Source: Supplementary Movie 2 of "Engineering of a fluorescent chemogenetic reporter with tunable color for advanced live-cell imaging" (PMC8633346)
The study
The authors engineered pFAST, a small protein tag that fluoresces when it binds an added dye; the choice of dye sets the colour. They test it in cultured cells, neurons and chicken embryos.

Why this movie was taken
It tests pFAST for two-colour live imaging in a multicellular tissue, the proliferating neural tube of the chicken embryo. Plasmids for mito-pFAST (mitochondria) and memb-iRFP670 (cell membranes) were electroporated in ovo at embryonic day 2; 24 h later the neural tube was dissected, mounted flat and filmed en face (apical surface towards the objective) on a spinning-disk confocal, with 1 µM of the dye HBR-3,5DOM to light up pFAST. There is a single merged panel. The text does not state the colours; from the look of the frames, red is probably mitochondria and green membranes. The printed clock runs from 0 to 42 min over 15 frames, so about 3 min apart. Scale bar 10 µm.

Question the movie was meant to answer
How do the mitochondria and membranes of the labelled cells look and change over time in this living tissue?

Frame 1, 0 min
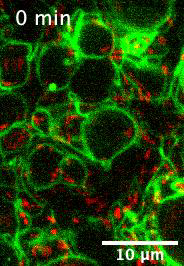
The tissue is the neuroepithelium of a roughly day-3 chick embryo, a pseudostratified sheet of dividing neural progenitors. In such epithelia each progenitor is a thin cell spanning from apical to basal surface; its nucleus travels along this axis with the cell cycle and divides at the apical side, and differentiating neurons leave basally. Mitochondria have to share the narrow cytoplasm left around the nucleus and in the processes. Memb-iRFP670 outlines the cells that took up plasmid, and mito-pFAST, lit by its dye, marks their mitochondria, so the movie tests whether both can be followed as living cells change shape, move or divide.

At the start the cells are tightly packed, and this en face section cuts them crosswise. Broad, rounded profiles, mostly about 5–7 µm wide, have nearly empty interiors with a few mitochondria at the rim, as expected if a nucleus, itself unlabelled, fills the cell at this level; one of about 8.5 µm is cut off by the edge of the field. Some could be cells rounded for mitosis, but without a DNA marker one frame cannot tell. Narrow profiles between them, probably processes of neighbours whose nuclei lie at other depths, hold many of the short, clumped mitochondria. Membrane brightness varies greatly between cells, consistent with mosaic plasmid uptake and with closely apposed membranes. No cleavage furrow is evident.

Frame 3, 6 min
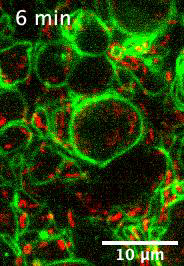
The central progenitor is swelling at this level, probably rounding up for mitosis. Its profile grows from about 7 to 9 µm across in 6 min, with most of the widening in the first 3, and by the end mitochondria line its rim and reach inward in patches, while the very middle stays free of them. That does not show whether the nucleus is still intact, because a nucleus, or the spindle and chromosomes that follow envelope breakdown, would each keep organelles out. In other epithelia, actomyosin tension and osmotic pressure round cells entering mitosis. A cell body sliding apically, or a small focus shift, could also bring a wider section with more cytoplasm into view; no furrow is visible. Mitochondria also brighten across the whole field, probably as dye enters the tissue, so part of their appearance here may be labelling.

Neighbours give way: the dark profile bordering the swelling cell becomes shallower as the shared membrane bows toward it, showing how readily this packed tissue deforms.

Beside the membrane-rich cluster, mitochondria now encircle a membrane ring roughly 1–1.5 µm wide, perhaps a neighbour's process indenting the cell or a large internal vesicle. Elsewhere mitochondria shift over minutes but stay short and clumped.

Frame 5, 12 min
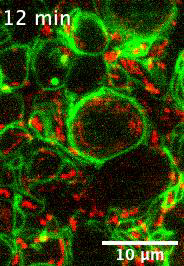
The central progenitor has nearly finished swelling and is now reorganising inside. It widens only from about 9 to 9.5 µm, while its mitochondria draw back from their inward patches into a band beneath the membrane around an open zone about 5 µm across. The clearing is already marked at 9 min and persists at 12. In human cells the spindle sits in an exclusion zone largely free of mitochondria and other organelles (PMC9066052), so a spindle with its chromosomes would fit prometaphase or metaphase, but neither is labelled, and an intact nucleus in this plane would leave the same gap. No furrow has formed.

The unlabelled-looking neighbour beside it is squeezed further, losing about a sixth of its area, and the swollen cell's border now peaks next to it. The membrane ring by the bright cluster is gone by 9 min, leaving a compact mitochondrial clump, so it was transient or left this plane.

In a rounded cell nearby, a micron-sized membrane spot seen in the first minutes is back in this section from 9 min, and a second spot brightens at 12, probably endosomes moving through the plane.

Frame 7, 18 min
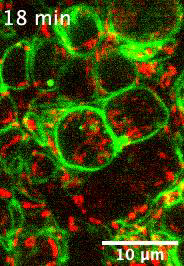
The central progenitor divides, confirming that its rounding was mitotic. By 15 min it has stretched to about 12 µm and narrowed across, without a clear furrow, while mitochondria re-enter its middle, as expected of anaphase. By 18 min a continuous membrane separates two daughters, each about 8 µm across, so the furrow crossed this section in roughly 3 min, presumably driven by an actomyosin ring. The earlier central clearing was therefore probably spindle and chromosomes rather than an intact nucleus.

Both daughters inherit mitochondria, concentrated near the new boundary; the emptier far sides probably hold the separated chromosomes. The daughters lie side by side in the sheet, fitting a planar division that can leave both at the apical surface. Membrane is bright at one end of the boundary, perhaps from folding or overlap; whether abscission has occurred cannot be seen.

Above them, a small neighbouring profile widens from about 3 to 5 µm and its middle empties, perhaps as a nucleus moves into this plane, though a focus shift could contribute.

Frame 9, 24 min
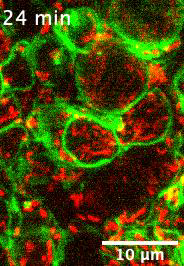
A second progenitor is probably now rounding up for mitosis, directly beside the new daughters. Its profile grows from about 5.5 to 9.5 µm in 6 min, so whatever first opened it, perhaps an arriving nucleus, has led on to full rounding. At 21 min its mitochondria lie only at the rim; by 24 they extend inward while the very middle stays sparse, much as in the first cell before it cleared. The dark neighbour on its far side is squeezed thinner, as expected when a rounding cell pushes outward.

The daughters shrink in this section, each from about 8 to 7 µm, and their shared border shortens by roughly half as a membrane-rich wedge opens at the end facing the swelling cell. Their bodies are probably narrowing at this depth as they re-elongate, with that neighbour pressing on them. This need not mean apical constriction: in chick spinal neuroepithelium the apical surface is smallest by anaphase and widens again after division (PMC10570144). Mitochondria spread into the daughters' emptier sides and look more thread-like, which fits post-mitotic fusion, though fragments lining up would look similar. A bright membrane spot lies about 2 µm further along the border than before; it may be midbody-associated membrane, but abscission remains unresolved.

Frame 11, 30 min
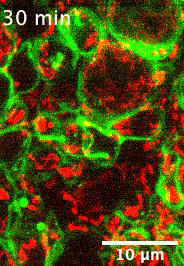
The second progenitor holds its mitotic shape, probably in prometaphase or metaphase. It stays about 10 µm across at 27 and 30 min, so its rounding has levelled off. Its mitochondria are densest beneath the membrane and thin toward a sparse middle in both frames, a weaker gap than the sharp one in the first cell; a spindle and chromosomes in or near this plane would explain it, but neither is labelled. No furrow is visible.

The daughters keep shrinking in this plane, flattening from about 7 to 4 µm deep, and their shared border dwindles almost to a corner contact. Re-elongation and pressure from the rounded neighbour fit, though the cells or the focal plane may also have shifted in depth. At 30 min the right daughter's mitochondria clump at its inner corner and leave the rest empty, perhaps where a reforming nucleus lies. The left daughter's profile is no longer simple: a curved membrane now crosses the place it held at 27 min, with mitochondria on one side and a small empty compartment about 3 µm wide on the other. The daughter may have folded or a neighbour may have entered this plane, so from here its identity is uncertain. The thread-like mitochondria have left this section, so fusion remains untested.

In the rounded cell with membrane spots, one spot stays drawn out at roughly 2–2.5 µm, possibly fused endosomes or infolded membrane.

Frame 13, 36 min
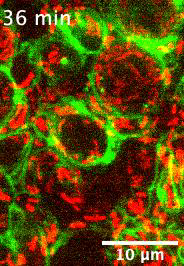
The second progenitor is still rounded and probably still in mitosis, and its mitochondria now move into its middle. It stays about 10 µm across with no elongation or furrow, but mitochondria begin to enter the sparse centre by 33 min, and by 36 they form a rim plus strands across the interior. In the first cell such re-entry came together with elongation, just before the daughters separated, so this could be late metaphase approaching anaphase; a section that has slipped off the spindle would look similar.

The daughters' territory diverges. Where the left daughter lay, a rounded profile opens mostly by 33 min, its empty centre widening while its mitochondria withdraw to the rim by 36. It probably holds an interphase-like nucleus, either the left daughter's reformed one or a neighbour's moving into plane. The right daughter thins to about 2.5 µm deep, packed with mitochondria, suggesting its nucleus lies at another depth. Focus drift could contribute.

In the rounded cell with membrane spots, the drawn-out spot shrinks to about 1 µm, so that elongated form did not last.

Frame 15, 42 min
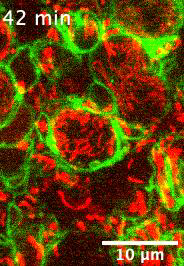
The second progenitor is now dividing, which confirms it was in mitosis. Still one rounded, mitochondria-filled body at 39 min, by 42 min it spans about 12–13 µm and is pinched at the waist into two lobes, each packed with mitochondria. Cytokinesis is therefore probably under way, though no continuous membrane yet separates the lobes in this weakly membrane-labelled cell. A small empty profile about 3.5 µm wide opens beside the waist, probably a neighbour filling the space freed there.

The rounded profile in the left daughter's former place may be a third progenitor entering mitosis. Its mitochondria, confined to the rim at 36 min, invade the centre by 39 and fill it with short strands by 42, while it widens from about 7.5 to 8.5 µm. Envelope breakdown in a rounding cell would explain this abrupt entry. A nucleus sliding out of this plane, leaving mitochondria-rich cytoplasm behind, would also fill the centre, and the first cell's middle did not fill in this way as it rounded. If it is mitosis, this is a neighbour rather than the left daughter, which could hardly re-enter mitosis so soon.

In the rounded cell with membrane spots, the spot draws out again to nearly 2 µm at 39 min, then is gone from this section.

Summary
The neuroepithelium is a packed sheet of progenitors spanning from apical to basal surface; in such epithelia nuclei move apically to divide. At 0 min most wide profiles are nearly empty inside, probably filled by nuclei, with mitochondria at their rims and in the narrow profiles between. The central progenitor swells from about 7 to 9.5 µm by 12 min. Its mitochondria first reach inward from the rim, then gather beneath the membrane around a clear zone about 5 µm wide, probably occupied by spindle and chromosomes. It elongates by 15 min as mitochondria re-enter its middle, and a membrane separates two mitochondria-containing daughters by 18 min. They shrink in this plane through 30 min, probably re-elongating as their neighbour expands, after which their fates cannot be followed securely. That neighbour rounds to about 10 µm between 18 and 24 min, fills its sparse middle with mitochondria between 30 and 36 min, and is pinched into two lobes by 42 min, with division unfinished. Where the left daughter lay, a third profile fills with mitochondria from 39 min and may be a cell entering mitosis. Surrounding cells deform throughout, so the tissue accommodates each rounding and division.

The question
Partly answered. Both markers can be followed together through live division. Membranes outline labelled cells and show rounding (0–12 min), a new boundary between daughters (15–18 min) and continual reshaping of neighbours. Mitochondria are short and clumped in most cells, but in the first dividing cell they line the rim around a clear middle (9–12 min) and re-enter it at 15 min, and both daughters inherit them (18–24 min). The second cell is weakly membrane-labelled, so its furrow at 42 min is seen mainly from its mitochondria. One optical plane cannot show total mitochondrial content or nuclear migration, so it cannot say whether the sisters inherit equally; in chick neuroepithelium unequal shares become frequent at this age and the smaller share goes with neuronal fate (PMC12706016). The mean mitochondrial signal rises about fourfold across the field. This may reflect slow dye entry, as related work expected a similar ligand to take 15–30 min to diffuse into this tissue (PMC12706016), or focus drift, so it is not evidence of increasing mitochondrial mass. A rounded profile of about 9 µm at the field edge never divides, so roundness alone does not prove mitosis.

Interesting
First, mitochondria keep out of the cell's middle before division, then return. Spindle exclusion probably explains this, since human mitotic cells have a largely mitochondria-free spindle zone (PMC9066052), but active cortical tethering could contribute. Confidence is fairly high for the first cell. It is lower for the second, whose gap was weaker and whose refilling began about 9 min before it was seen pinched, against about 3 min between refilling and a complete boundary in the first. Volumetric imaging with DNA and microtubule markers, plus actin or microtubule inhibition, would test it.

Second, two adjacent progenitors divide and a third may enter mitosis within 42 min. They could be related cells with similar timing, or mechanically coupled neighbours; chance is equally plausible with so few cells. Clonal tracking over larger fields, compared with randomised timings, and local tension changes could separate these.

Third, mitochondria look more thread-like in the new daughters at 24 min, suggesting fusion after mitosis, as reported at mitotic exit in other cells (PMC8595210). Confidence is low, because aligned fragments look alike and the threads leave this section by 30 min. Photoactivatable matrix proteins would show content mixing, and mitofusin loss should prevent it.

